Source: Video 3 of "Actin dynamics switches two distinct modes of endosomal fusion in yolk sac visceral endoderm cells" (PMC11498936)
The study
The authors film individual late endosomes and lysosomes in visceral endoderm cells of whole embryonic day 8.5 mouse embryos, which have very large endocytic vesicles, and test what actin does in vesicle fusion.

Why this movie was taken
It is a drug-treatment movie. The embryo was pretreated for 5 min with 0.1 µM cytochalasin D, a cell-permeable inhibitor of actin polymerisation, which was also kept in the medium during filming. Vesicles were pulse-labelled for 5 min with Alexa Fluor 488-transferrin (green), which fills endocytic vesicles that have taken it up; actin itself is not labelled. Single panel, confocal, focused on the layer below the cell surface that the authors say contains late endosomes. No clock is printed; the methods give 40 images at 5 or 10 s intervals at room temperature, and the matching experiment was filmed for 400 s from 5 min after labelling, but this file's exact timing is not stated. Scale bar 10 µm.

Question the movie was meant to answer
How do neighbouring labelled late endosomes behave towards each other over time when actin polymerisation is inhibited?

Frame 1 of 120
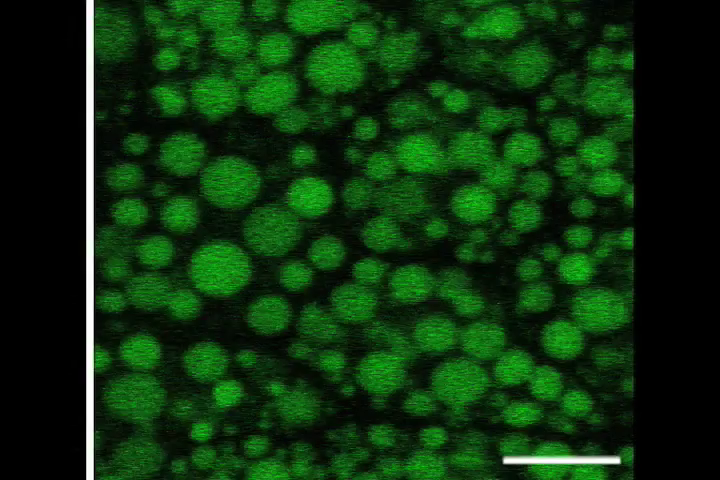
Visceral endoderm cells are the absorptive epithelium around the early mouse embryo, taking up maternal proteins at their apical surface and passing them through endosomes to lysosomes for digestion, which feeds the embryo before the placenta takes over. In cells generally, late endosomes grow and mature by fusing: Rab7 and the HOPS complex tether two membranes, SNAREs merge them, and the contents mix. Actin could help by pushing or holding vesicles together, or by reshaping the joined membrane, or could hinder as a barrier between them. Cytochalasin D caps filament barbed ends and blocks growth, so the movie tests which steps still proceed without new actin assembly.

Transferrin has already reached a crowded population of vesicles in this subapical layer, from about 1 to 5 µm across, so uptake and delivery have supplied this compartment despite the drug. The signal fills each lumen evenly, and neighbours differ in brightness, probably because they received different amounts of cargo or lie at different depths. Most vesicles are round, as expected of membranes under even tension. Many touch or nearly touch, as the large dim vesicle and its smaller, brighter neighbour do, yet keep distinct brightness, so their contents have evidently not mixed. One frame cannot show whether such pairs are tethered, about to fuse or merely crowded.

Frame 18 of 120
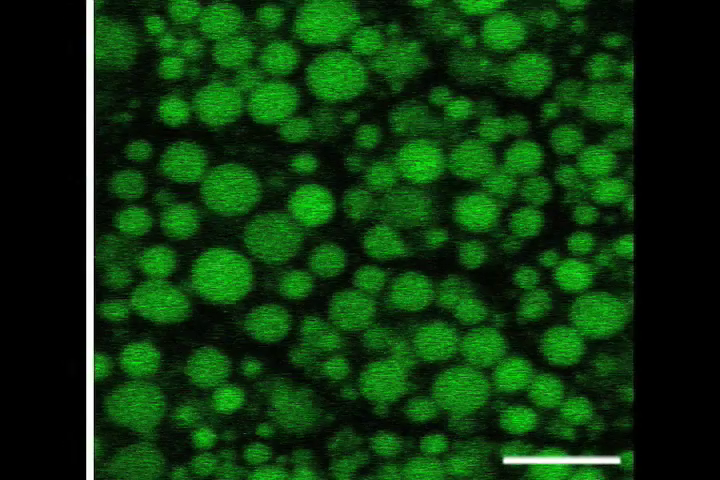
Late endosomes are still fusing with new actin assembly blocked. Near the edge of the field beside the largest bright endosome, a large dim vesicle and its smaller neighbour start as two separate bodies in contact. Before their outlines join, the smaller one dims by about a quarter while the larger brightens by about a tenth. Cargo may already be passing through a narrow opening, though the small vesicle could also be tilting out of the focal plane. They then become one elongated body that tapers toward the smaller partner's side, and end as a single smooth oval with even transferrin signal. A shared lumen fits this better than overlap. The joined membrane rounds up over several frames, probably as membrane tension widens the neck while the vesicle sheds surplus surface. Without an untreated control here, I can't say whether this pace is slowed by the drug.

Two other lobed bodies also round up, and a cluster of small vesicles is replaced by one round vesicle. These are probably fusions too, though a focus shift could contribute.

Contact alone isn't enough: the large dim endosome and its brighter neighbour stay pressed together with their brightness unmixed, so this pair may lack tethers or SNAREs ready to act.

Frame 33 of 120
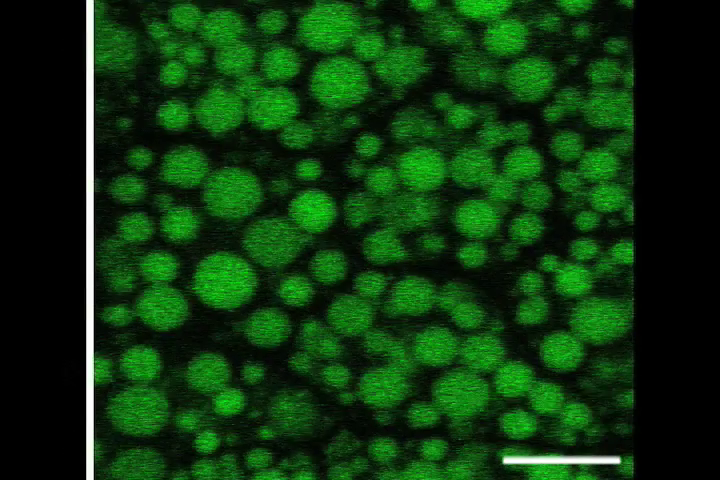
The fused endosome beside the largest bright one is finishing its change of shape. It starts as a tilted oval, shortens gradually and is now nearly round, with its transferrin signal still even and no sign of splitting back into two. That supports the earlier reading of a true fusion and shows that late rounding can proceed with new actin assembly blocked. Two joined spheres have more membrane than one sphere of their combined volume needs, so the slow rounding probably reflects removal of that surplus, perhaps through tubules too fine to see here, or swelling by water entry. Existing actin filaments may remain, so this doesn't rule out a role for actin.

Two less certain changes occur elsewhere. Just outside the lower crowded group, a small bright vesicle lying on a large blurred one loses its separate signal, leaving one blurred, rounder body. Their contents may have mixed, but overlap at different depths fits too. In the central group, a brighter vesicle appears against one side of a broad dim one, probably by moving into the focal plane, and the two keep different brightness.

Most other neighbours keep their sizes and arrangement while drifting together, and the large dim endosome still hasn't mixed with its bright partner. Long contact without merging suggests that fusion competence, more than proximity, is limiting for these vesicles.

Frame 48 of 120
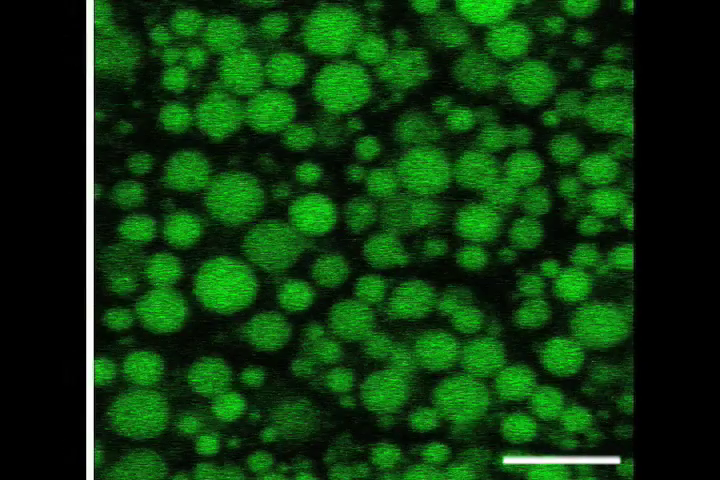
Two late endosome fusions proceed under cytochalasin D, and one shows cargo crossing between partners. In the central group, the largest endosome suddenly sends transferrin into a very faint vesicle wedged at its side. The faint partner doubles in brightness and shows as an arm joined to the endosome, while the endosome itself dims by about an eighth. The arm is then absorbed, leaving one round vesicle that has grown from about 3.9 to 4.3 µm across. Brightening of one partner as the other dims is what mixing through an open pore predicts. A focus shift doesn't fit, because nearby vesicles don't change alike.

At about the same time, in the crowded cluster that holds the two large round vesicles, a round vesicle and a fainter, smaller one wedged beside it become a single body that tapers toward the faint partner. It then rounds into a larger vesicle with even transferrin signal.

In both, the contents mix within one imaging interval, while the shape takes a few more images to round. Merging and mixing therefore seem fast once the membranes open, and reshaping is the slower step, as in the earlier fusion.

The large dim endosome and its bright partner remain unmixed, so contact still isn't sufficient.

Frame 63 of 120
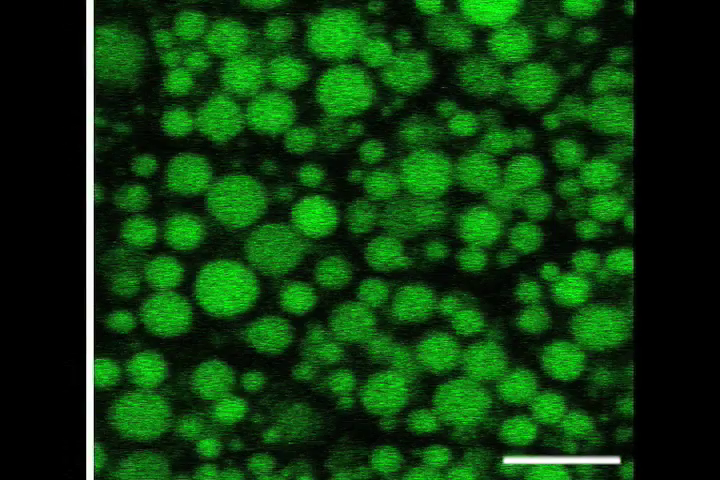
No clear new fusion takes place in this interval, and most contacts hold. The two endosomes that merged in the last interval stay round and keep their new sizes with even transferrin signal, so those fusions are lasting and their membranes have settled without new actin assembly.

In the central group, a broad, very dim vesicle and a brighter one against its side, both next to the group's largest endosome, remain distinguishable throughout. The brighter side stays about 30 to 40% brighter than the dim side. Open lumens would be expected to even out quickly, as they did in the earlier fusions, so these two are probably only docked or overlapping. Both have soft edges and lie partly out of focus, so their true contact can't be judged.

Elsewhere, touching endosomes mostly keep separate outlines, and the large dim one still hasn't mixed with its bright partner. The group drifts slightly together without rearranging. With new actin assembly blocked, these vesicles stay in place and in contact, which again suggests that membrane readiness, rather than meeting a partner, limits fusion here.

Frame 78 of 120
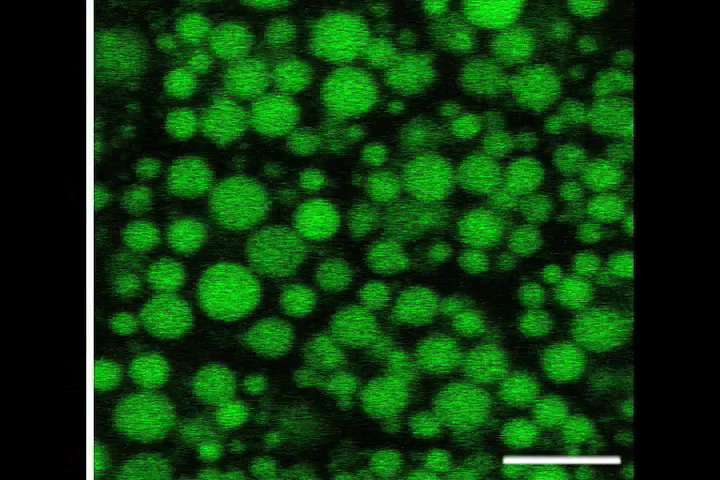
A small late endosome appears to fuse with a larger one at the outer edge of the cluster next to the two large round vesicles. At first the pair sits close together as separate bodies; midway through the interval the larger endosome is drawn out toward where its small partner had been, and the partner is no longer visible on its own. The joined body then rounds up while keeping an even transferrin signal. The smaller partner brings little extra membrane, which may be why rounding here finishes within a few images. Merging and rounding therefore both continue with new actin assembly blocked.

Two softer changes are harder to read. In the central group, the brighter vesicle against the broad dim one loses part of its extra brightness early in the interval, and its border becomes hard to see. The dim side doesn't brighten detectably, so this could be a fusion diluted into a larger volume or the brighter vesicle sinking out of focus. In the lower crowded group, a lobed pair comes to look like one broader body, but its edges are soft and its brightness uneven, so I wouldn't count it.

The large dim endosome and its bright partner stay in contact but unmixed.

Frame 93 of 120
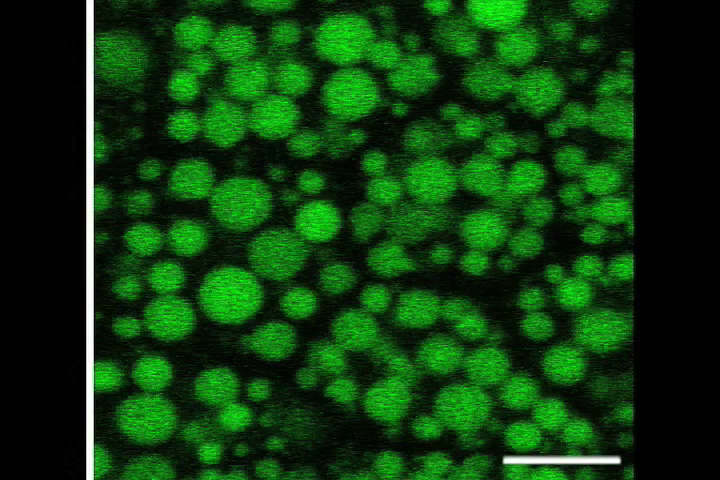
No clear new fusion takes place in this interval, so with new actin assembly blocked, merging remains sporadic even where late endosomes are crowded. The large dim endosome and its bright partner still touch without mixing their transferrin. Elsewhere, most touching neighbours also keep separate outlines and brightness while the whole group drifts together, so lasting contact still isn't enough.

The broad dim body in the central group loses the last of its brightness difference and becomes even from side to side. That makes fusion with its brighter neighbour possible, but the change is gradual, unlike the sudden mixing seen in the clear fusions, and the body stays elongated. The brighter vesicle leaving the focal plane fits at least as well.

In the lower crowded group, two bright spots can again be told apart within the body that had looked single, so overlap at different depths is likelier there than fusion.

Beside the largest bright endosome, a mid-sized endosome keeps a faint taper throughout without rounding up. This could be a membrane tubule carrying surplus membrane away, or a small weakly labelled vesicle docked against it; the resolution can't separate these. A taper alone is weak evidence of fusion.

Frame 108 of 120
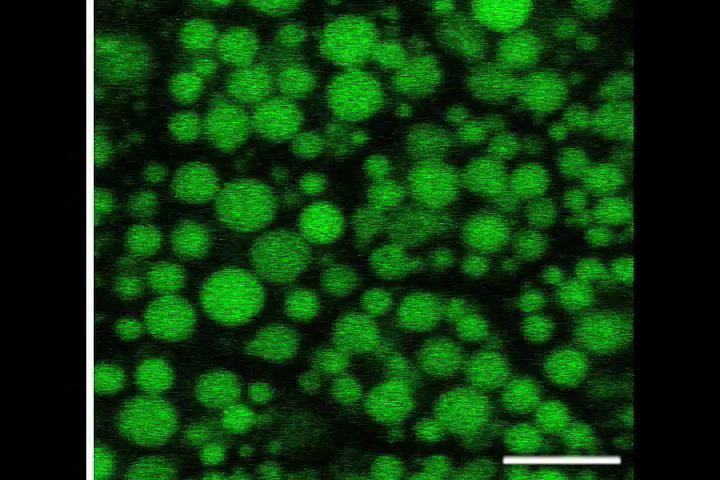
Most late endosomes stay as they were, so with new actin assembly blocked, fusion remains occasional. The large dim endosome and its bright partner still touch without mixing, and the neighbours in the upper cluster also keep separate outlines as the group drifts together.

In the central group, the dim, fairly round vesicle beside the broad dim body lengthens early in the interval, and its border with that body becomes harder to see. This could be another fusion of two weakly labelled endosomes, but their similar brightness means content mixing would barely show. Both are also soft-edged, so a small focus shift could look the same.

Near the far edge of the field, a bright endosome that touches two smaller ones shrinks and dims by about a tenth, while the larger of those neighbours holds its brightness. It may be sinking out of the focal plane or passing cargo to a vesicle below; neither touching neighbour grows as a recipient should.

The tapered endosome next to the largest bright one hasn't rounded up. Its faint bump now blends into a broader, more pointed end, perhaps as a docked vesicle presses into it or membrane is drawn outward. Without a partner clearly lost and rounding afterwards, I wouldn't count any of these as a fusion.

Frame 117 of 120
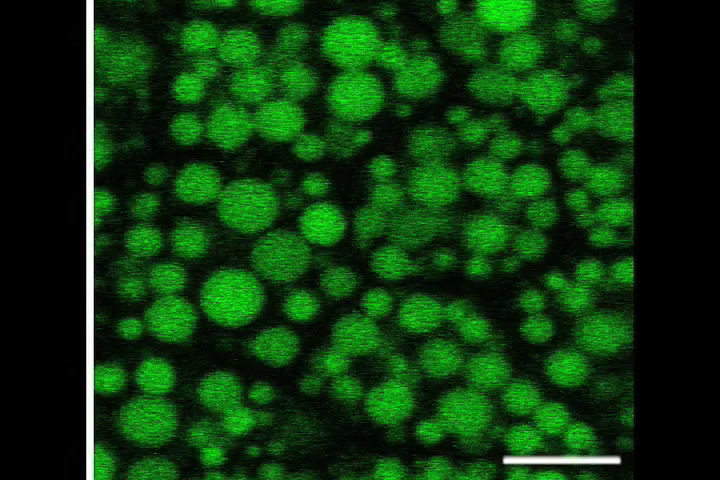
The tapered late endosome beside the largest bright one doesn't complete a fusion. Its pointed end, longest at the start of the interval, draws back partway, but a tip remains and the vesicle is no rounder or larger than in earlier intervals. A small partner opening into it should have added volume and then rounded up, as in the clear fusions. A docked vesicle or a membrane tubule that lengthens and retracts fits better.

Elsewhere the contacts hold. The large dim endosome keeps about two thirds of its bright partner's intensity, as it has since the first frame, so no detectable cargo has passed between them. The broad dim body in the central group remains elongated and unresolved.

The large blurred vesicle just outside the lower crowded group has lost about half its transferrin signal since the middle of the movie, with no neighbour brightening to match. It has probably sunk out of the focal plane; delivery of its contents to a lysosome below would look similar.

With new actin assembly blocked, then, late endosomes can still merge and round up, but most touching pairs don't. Whether the drug changes how often or how fast they do so needs the untreated comparison.

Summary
Visceral endoderm cells absorb maternal protein and pass it into large late endosomes, which mature and grow partly by fusing. Transferrin fills these vesicles throughout, and new actin assembly is blocked. No clock is shown. The file holds 40 distinct images, each repeated three times; if this is the matching 400 s recording, each image spans about 10 s and each frame about 3 s.

Between frames 1 and 18 (about the first minute), a large dim endosome and its smaller neighbour beside the largest bright endosome become one elongated body, nearly round by frame 33 (about 110 s). A cluster of small vesicles also gives way to one round vesicle. In frames 33–48 (about 110–160 s) two fusions follow almost together. In one, the central group's largest endosome passes transferrin into a faint side partner and absorbs it; in the other, a vesicle in the cluster with two large round ones takes in a fainter neighbour. In frames 63–78 (about 210–260 s) a small endosome joins a larger one. No clear fusion follows. A tapered endosome keeps its tip to the end, and a large blurred vesicle fades by half. Most touching neighbours keep separate outlines while the whole group drifts together.

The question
With actin polymerisation inhibited, neighbouring late endosomes can still fuse. The joined body is at first oval or tapered and then rounds up with even transferrin signal. The clearest cargo transfer is in frames 33–48, where the partner brightens as the endosome dims and then grows; frames 1–33 and 63–78 support it. Most pairs nevertheless stay in contact without merging, such as the large dim endosome and its bright partner, still distinct at frame 117.

The movie answers partly. It shows that new actin assembly isn't strictly required for fusion or rounding, provided the drug worked here. It can't alone show whether the drug changes fusion rate or speed, because actin is unlabelled and existing filaments may remain. The paper's untreated Video 1 shows at least four fusions among roughly 40 larger vesicles, against about five clear ones among roughly 100 here. Joined pairs there round within a few images, much as here. Vesicle size and unstated intervals prevent a firm comparison.

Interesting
1. The large dim endosome keeps about two thirds of its bright partner's intensity for the whole movie. They could lack tethers or paired SNAREs, or differ in maturity. I'm fairly sure they don't mix, but contact at membrane level is unproven. Imaging Rab7 and HOPS, with z-stacks, would test this.

2. The first fusion product is as wide as expected if the partners' volumes simply add: about 3.6 and 2.6 µm give about 4.0 µm. A sphere of that volume needs roughly a fifth less membrane than the two partners had, so surplus may leave as tubules or internal vesicles. I'm moderately sure, since the sizes come from one plane. Fast volumetric imaging with a membrane dye would test it.

3. Contents mix within one image interval in the clearest fusion, but rounding takes about two to seven images (about 20–70 s on the assumed timing). In the first fusion the smaller partner dims before the outlines join, which hints at a narrow opening that widens late, or at a depth shift. I'm unsure of the cause. Faster super-resolution imaging with and without drug would separate these.

